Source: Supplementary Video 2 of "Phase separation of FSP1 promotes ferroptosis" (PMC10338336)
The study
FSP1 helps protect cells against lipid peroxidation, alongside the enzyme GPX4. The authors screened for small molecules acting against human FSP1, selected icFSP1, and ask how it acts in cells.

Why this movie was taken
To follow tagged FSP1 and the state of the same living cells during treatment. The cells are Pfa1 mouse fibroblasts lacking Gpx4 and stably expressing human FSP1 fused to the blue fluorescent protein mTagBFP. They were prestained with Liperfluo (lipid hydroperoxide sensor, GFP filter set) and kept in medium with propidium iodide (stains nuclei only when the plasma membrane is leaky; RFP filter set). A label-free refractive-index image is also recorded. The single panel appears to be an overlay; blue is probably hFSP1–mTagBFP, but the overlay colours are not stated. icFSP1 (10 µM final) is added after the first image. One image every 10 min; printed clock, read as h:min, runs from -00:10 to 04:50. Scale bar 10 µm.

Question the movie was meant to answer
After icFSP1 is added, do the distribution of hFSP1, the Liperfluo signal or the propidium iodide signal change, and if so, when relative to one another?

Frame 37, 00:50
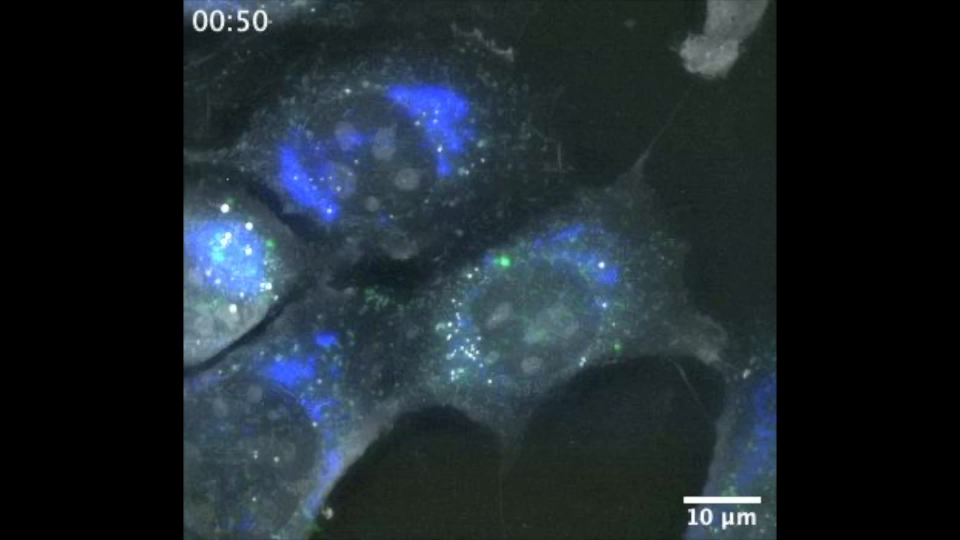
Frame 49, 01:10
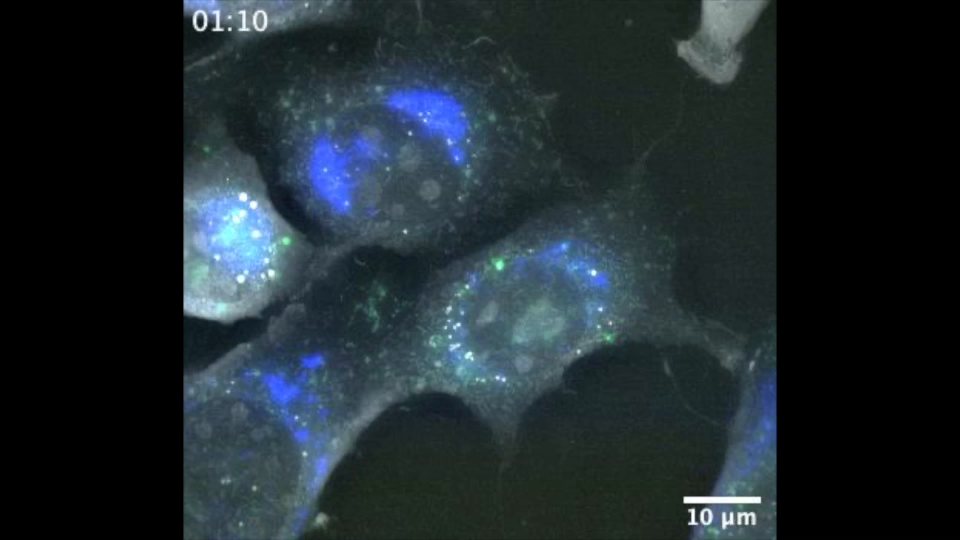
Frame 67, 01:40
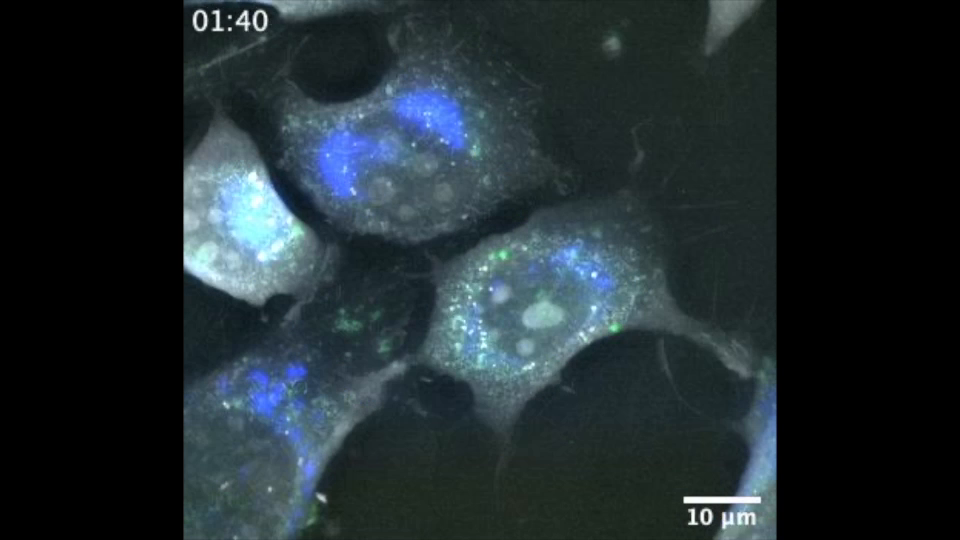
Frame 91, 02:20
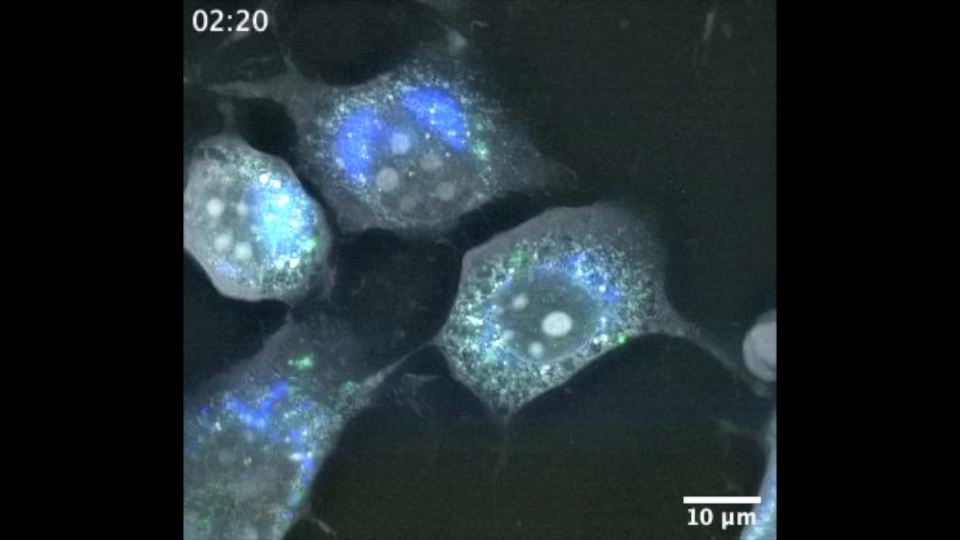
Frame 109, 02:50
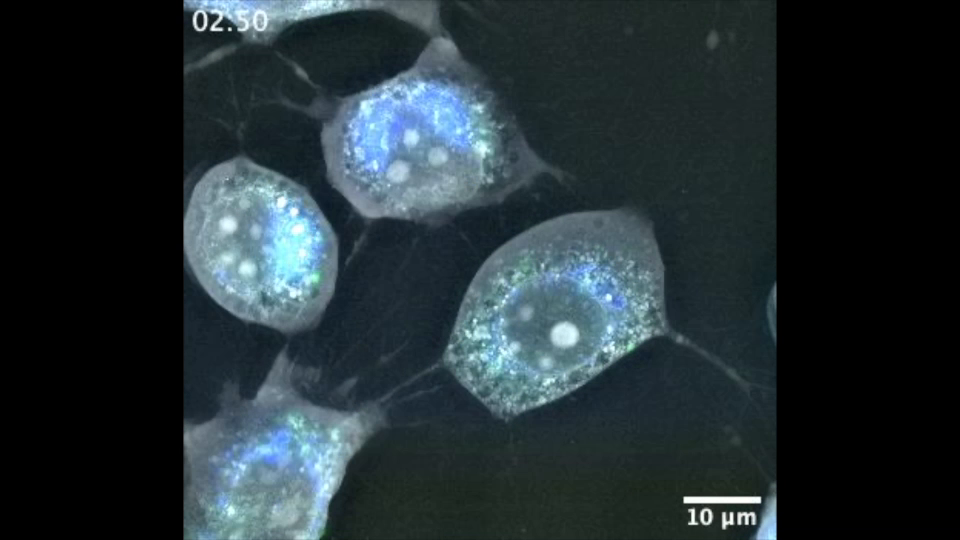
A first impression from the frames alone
A peripheral, network-like Liperfluo patch appears early in an FSP1-poor lamella and later compacts. Seen: by about 00:40-00:50 a cluster of fine, branched or granular Liperfluo-like structures stands out in the flat lamella. It persists for about two hours, tightens into a compact spot by 02:00-02:30, and is carried inward as the lamella retracts. It holds little visible FSP1 and lies far from the nucleus. The notes describe early signal mainly around the nucleus and as scattered specks, so they do not explain this patch. Inference: it could be a local oxidation site in ER, mitochondria or endosomes that lost FSP1 when the protein condensed elsewhere. Thickening cannot easily explain it, because the lamella stays thin and low in refractive index until late.

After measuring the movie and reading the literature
Lipid-oxidation dye lights an outlying membrane cluster
In one lamella of one drug-treated cell, a small patch in the lipid-oxidation dye channel appears where visible FSP1 has withdrawn, then becomes more concentrated without a lasting rise in its total signal, so the movie cannot tell local oxidation from gathering of already stained membrane.

What cannot be tested comes first. This rests on one lamella of one cell. The other two movies opened carry no Liperfluo, and there is no vehicle, liproxstatin, unstained or organelle-marked version of this imaging. Cause is therefore untested.

After icFSP1, FSP1 gathers into bodies. In the lower-left cell these leave a broad, thin lamella by about 40 min. A small green, granular patch is then detected there at 9 of 9 time points from 40 to 120 min, at 12-27 units above surroundings against at most 4.5 in cell-free areas. Fig. 2e shows the same field with channels separated: the patch is in Liperfluo at 60 and 120 min and not in FSP1. So it is not an overlay artefact. A possible precursor is visible at 20-30 min, but its identity with the later patch is uncertain.

The further check narrows the claim. The peak rises from about 20 at 60 min to 32 at 110 min, but signal summed over the thin lamella rises only from 40 to 60 min and then shows no net increase (18,926 at 60 min, 15,674 at 110 min). The later change therefore looks more like gathering than continuing local oxidation. Compaction is clear against 60 min but not against 40 min. After 120 min the lamella thickens. The network texture is not reliable in compressed colour.

Loss of visible FSP1 does not by itself predict the signal: 7-15% of the thin, body-free area around the patch exceeds background at 40-110 min. Nor is this evidently the first site, because perinuclear signal in both neighbours rises early, though focus and position also change then.

The best reading is an unidentified organelle cluster that becomes dye-positive as general peroxidation rises, then gathers and moves inward. Gathering of dyed membrane without extra oxidation is a close rival. The paper does show, in whole populations, that icFSP1 raises C11-BODIPY oxidation and liproxstatin-1 blocks it (Extended Data Fig. 3k); that supports oxidation in general, not at this spot.

Organelle-restricted early peroxidation is known: lysosomes before ER, ER before plasma membrane, and lipid droplets when FSP1 fails. The source paper describes a gradual cellular rise and does not comment on place. What remains new is the position of a single cluster, of modest interest.

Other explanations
(1) Gathering of dye-bearing membrane with no extra local oxidation (about 0.33). For: Liperfluo here is an intensity readout and summed signal does not rise after 60 min. Against: summed signal more than doubles from 40 to 60 min (8,550 to 18,926), but the 40-min value is uncertain because the patch lies by a moving cell edge.
(2) Local oxidation caused by local FSP1 loss (about 0.1). For: FSP1 bodies leave at 10-40 min, before the clear patch. Against: only 7-15% of the thin, FSP1-body-free area within 45 px exceeds background by 8 at 40-110 min (may include some cell-free area), so visible FSP1 absence does not predict signal; n = 1. BFP level per membrane was not measured.
(3) Seeding at the contact with the central cell (about 0.05). For: the cluster first lies near that seam at 20-40 min. No contact test.
(4) Overlay, compression or debris artefact (about 0.02). Against: Liperfluo-only panels and 9 of 9 time points.

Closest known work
Nearest opened: PMC11042398 (passages): BODIPY oxidation mainly lysosomal 1 h after RSL3, ER-like at 4 h. Same: early organelle-restricted signal. Differs: drug, dye, no FSP1 condensates, no lamella.
PMC12611765 (passages): FSP1 loss or inhibition gives BODIPY-C11 puncta on lipid droplets, prevented by ferrostatin-1, in PUFA-loaded U-2 OS cells. Same: local puncta when FSP1 protection fails. Differs: no condensates, identified organelle.
PMC10232733 (passages): ER first, plasma membrane later.
PMC11947162 (passages): spread at cell contacts; relevant only to rival 3.
PMC10338336 (passages): same movie, patch not described.
Left as new: only the position of one Liperfluo cluster in one lamella after FSP1 bodies moved inward.

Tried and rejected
Overlay or debris artefact: rejected by single-channel panels. Thickening as sole cause: disfavoured at 50-110 min (red ring 29-35), not after 120 min. Steady growth of oxidation: not supported, summed signal has no net rise from 60 to 110 min. Earliest site: not supported, neighbours' upper percentiles already rise at 0-20 min (upper cell 75th percentile 14 to 19, central 16 to 23) and a brighter central-cell speck exists by 20 min; the first step includes an image shift and a focus/exposure-like change, so this early rise is itself uncertain. Network morphology: not supported. Radius of gyration in a check: window-limited, not used. First top-hat run printed no numbers and was repeated. Lower-cell perinuclear series contaminated early by a bright neighbour, not used. At 120 min and later the thin mask shrinks, so a check sums after 110 min are not interpreted.

